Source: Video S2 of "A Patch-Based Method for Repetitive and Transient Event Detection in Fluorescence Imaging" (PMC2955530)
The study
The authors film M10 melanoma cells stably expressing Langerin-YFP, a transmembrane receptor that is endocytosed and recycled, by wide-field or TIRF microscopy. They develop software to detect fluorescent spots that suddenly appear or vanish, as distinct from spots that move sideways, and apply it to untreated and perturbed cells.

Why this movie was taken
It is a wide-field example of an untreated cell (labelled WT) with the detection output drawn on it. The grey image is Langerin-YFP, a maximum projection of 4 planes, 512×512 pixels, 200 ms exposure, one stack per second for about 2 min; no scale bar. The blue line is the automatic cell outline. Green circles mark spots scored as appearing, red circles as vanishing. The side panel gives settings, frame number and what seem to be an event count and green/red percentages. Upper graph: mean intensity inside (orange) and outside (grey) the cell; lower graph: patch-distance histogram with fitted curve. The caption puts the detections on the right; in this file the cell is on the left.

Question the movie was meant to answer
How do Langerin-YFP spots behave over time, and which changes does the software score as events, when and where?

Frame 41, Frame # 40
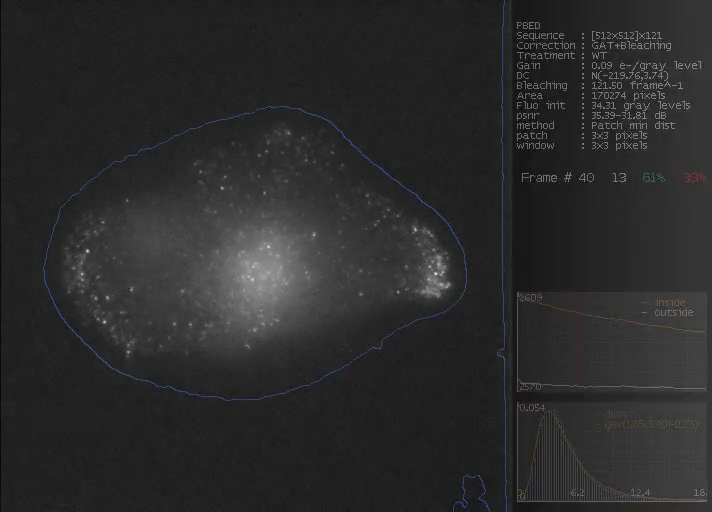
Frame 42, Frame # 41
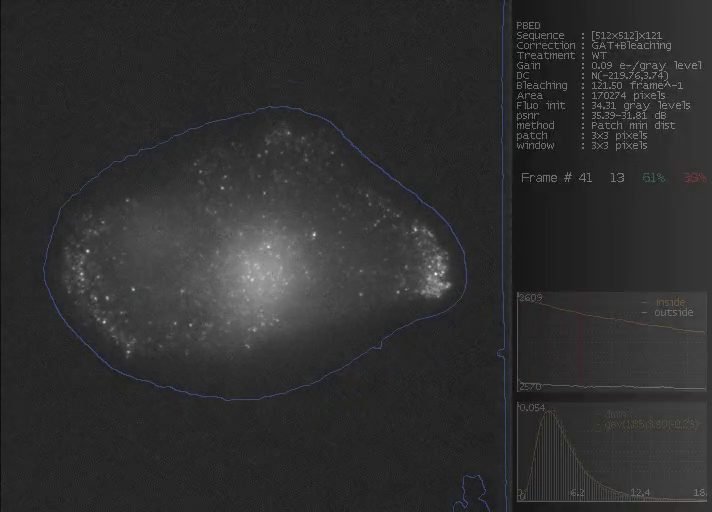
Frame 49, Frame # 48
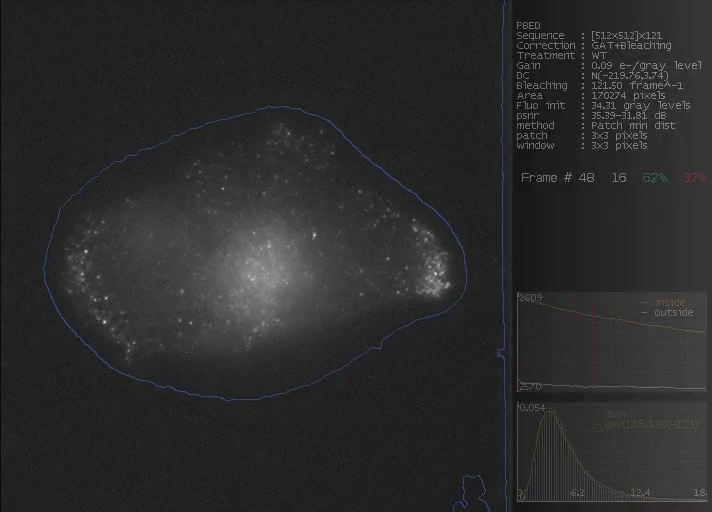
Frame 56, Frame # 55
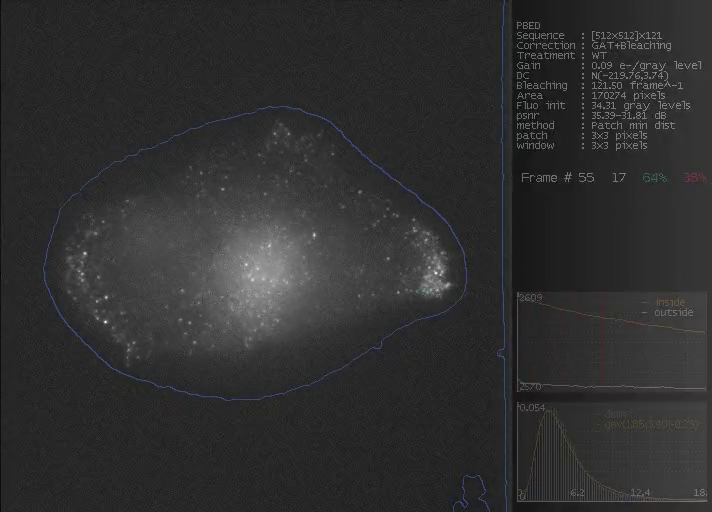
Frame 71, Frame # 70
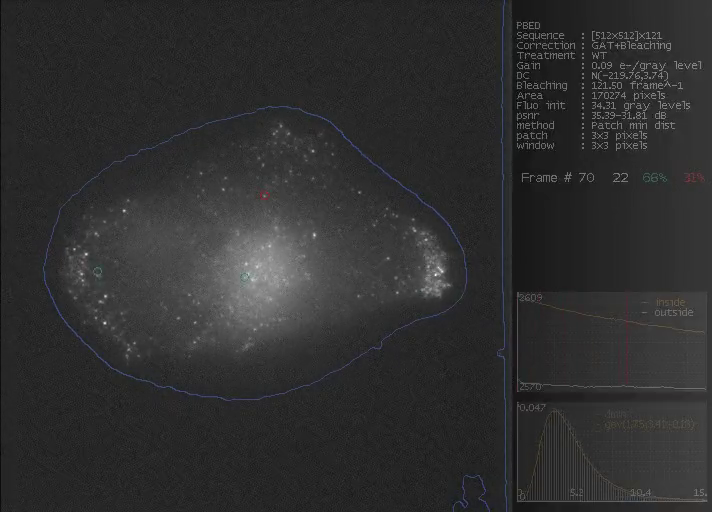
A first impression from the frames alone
A Langerin structure immobile for about 72 s comes apart, and one piece travels toward the narrow end. According to the notes, the structure is compact at Frame 105 and a cluster of weaker puncta at Frame 106. One piece then moves off from Frame 107 while the rest stays at the old site. This could be a sorting endosome emitting a receptor carrier, which would link a long-lived stayer to outward traffic. It was not scored as an event, so the detector would miss carrier birth by fission. Two apposed carriers parting would look the same at this resolution.

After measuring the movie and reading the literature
Parked Langerin spot parts: one stays, one moves
In one untreated cell a bright receptor spot settled beside an older dim spot, sat there about 72 seconds, stretched slightly and then parted, one piece staying and one sliding about a dozen pixels away, but the images cannot tell a true split from two touching objects separating.

What cannot be tested comes first. Whether this Langerin structure split, or two touching objects separated, cannot be decided from a one-colour, compressed, four-plane projection. The one quantitative test available, conservation of light, gives anything from 47% to 95% depending on the aperture.

The sequence itself is real, as one event in one cell. A bright spot sits still from file f35 to f106 with drift below 0.1 px, then becomes weaker puncta at f107, and one of them moves away over the next frames while others stay.

It is not a single compact body coming apart from nothing. A dim spot, C, was there from about f14, some twenty frames before the bright spot settled beside it, and it is still there afterwards at similar strength. At first I took C to be the whole residue. A further check went against that. Before arrival the residue site holds one narrow spot of flux 258; afterwards it is wider, centred 1.8 px higher and holds 517. A second stayer, B, remains where the bright body was. It was almost absent just before arrival, and synthetic images of the mover plus C produced no false B in 4 trials.

So the bright body did part into B, which stayed, and M, which moved. The two cannot be told apart early in the stay. Their fitted gap widens from 1.5 px at f81-85 to about 2.7 px by f101-106, then to 11 px at f111. That suits slow stretching before fission, and equally two neighbours sliding apart. Several puncta converge on the site at f31-35, so B and M may have arrived separately.

Two parts of the original story fail. The mover covers only 11-14 px of about 120 toward the narrow end, comes partly back and is lost. And the site was scored: the video has a green appearing ring at f34, and Figure 7B has a red disappearing ring on the spot. The figure gives no time, and the video has no red ring at the break, so linking that ring to the parting is inference.

The sudden drop in brightness needs caution, since 10 of 79 static-spot endings in the movie fall on f107.

Such partings are uncommon in these data: 2 of 38 bright endings inspected, both in untreated cells. Docking and leaving at sorting endosomes is already documented with identified compartments (PMC9359993). What is left is one unlabelled Langerin example. Unprojected planes and a second colour would decide.

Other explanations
1. True fission of the bright body, B staying and M leaving, about 35%. For: B absent before arrival and kept at similar amplitude afterwards; gradual widening from 1.5 to 2.7 px over about 20 frames, then rapid separation; 1 S1 event with light kept. Against: light not shown conserved here (M about halves in one step); no neck; B could be one of the converging puncta.
2. Assembly and later dispersal of a Langerin concentration ('packing and unpacking'), about 6%. For: light in radius 8 px rises from 463 to 1546 at f34->35 and falls on dispersal. Against: two persistent residual spots and a directed mover.
3. Fusion or kiss-and-run between M and C with cargo transfer, about 5%. For: M about 55 on arrival, about 100 parked, 50-60 on leaving. Against: C gains no lasting light.
4. Height, focus or codec effects producing the main change, about 4%. For: 10 of 79 endings share f107. Against: median spot ratio 0.94 at f107 and separation that grows over five frames.

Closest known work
Nearest opened: PMC9359993 (passages): Rab11 and Rab5 vesicles dock on SNX1 endosomes, stay for residence times in 4 s steps in HeLa (7 s in worm), and leave, with cargo brightness rising or falling. Same: arrive, stay, leave. Differs: two colours, identified compartments, many events, genetic tests. Left as new: only one unlabelled example with Langerin-YFP and a roughly 72 s stay.
PMC2955530 (source, opened): same spot ringed as events, parting not analysed.
PMC3618057 (opened, passages): summarises Langerin vesicles being formed and sorted in recycling compartments under myosin Vb/Rab11A/Rab11-FIP2; no single parting event in the passages read.
PMC12937800 (pause-and-run) and PMC9274145 (endosome bud fission): title and abstract opening only, not opened.

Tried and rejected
Withdrawn after re-checking: my first reading that the residue was just the older companion; its centre, width and flux changed. Drift and saturation excluded. Whole-field dimming: median spot ratio 0.94, but endings cluster at f107. Two-Gaussian fits also improve several control spots (RSS ratio 0.35-0.90), so model preference alone is weak; a synthetic control was added (0 of 4 false B). Fit labels of B and M swap before f76 because they are not resolved. Conservation of light: 47-95%, unusable either way. A first colour search missed the f34 ring; a median-subtracted search found it. Five literature searches found no Langerin fission movie among the papers returned.

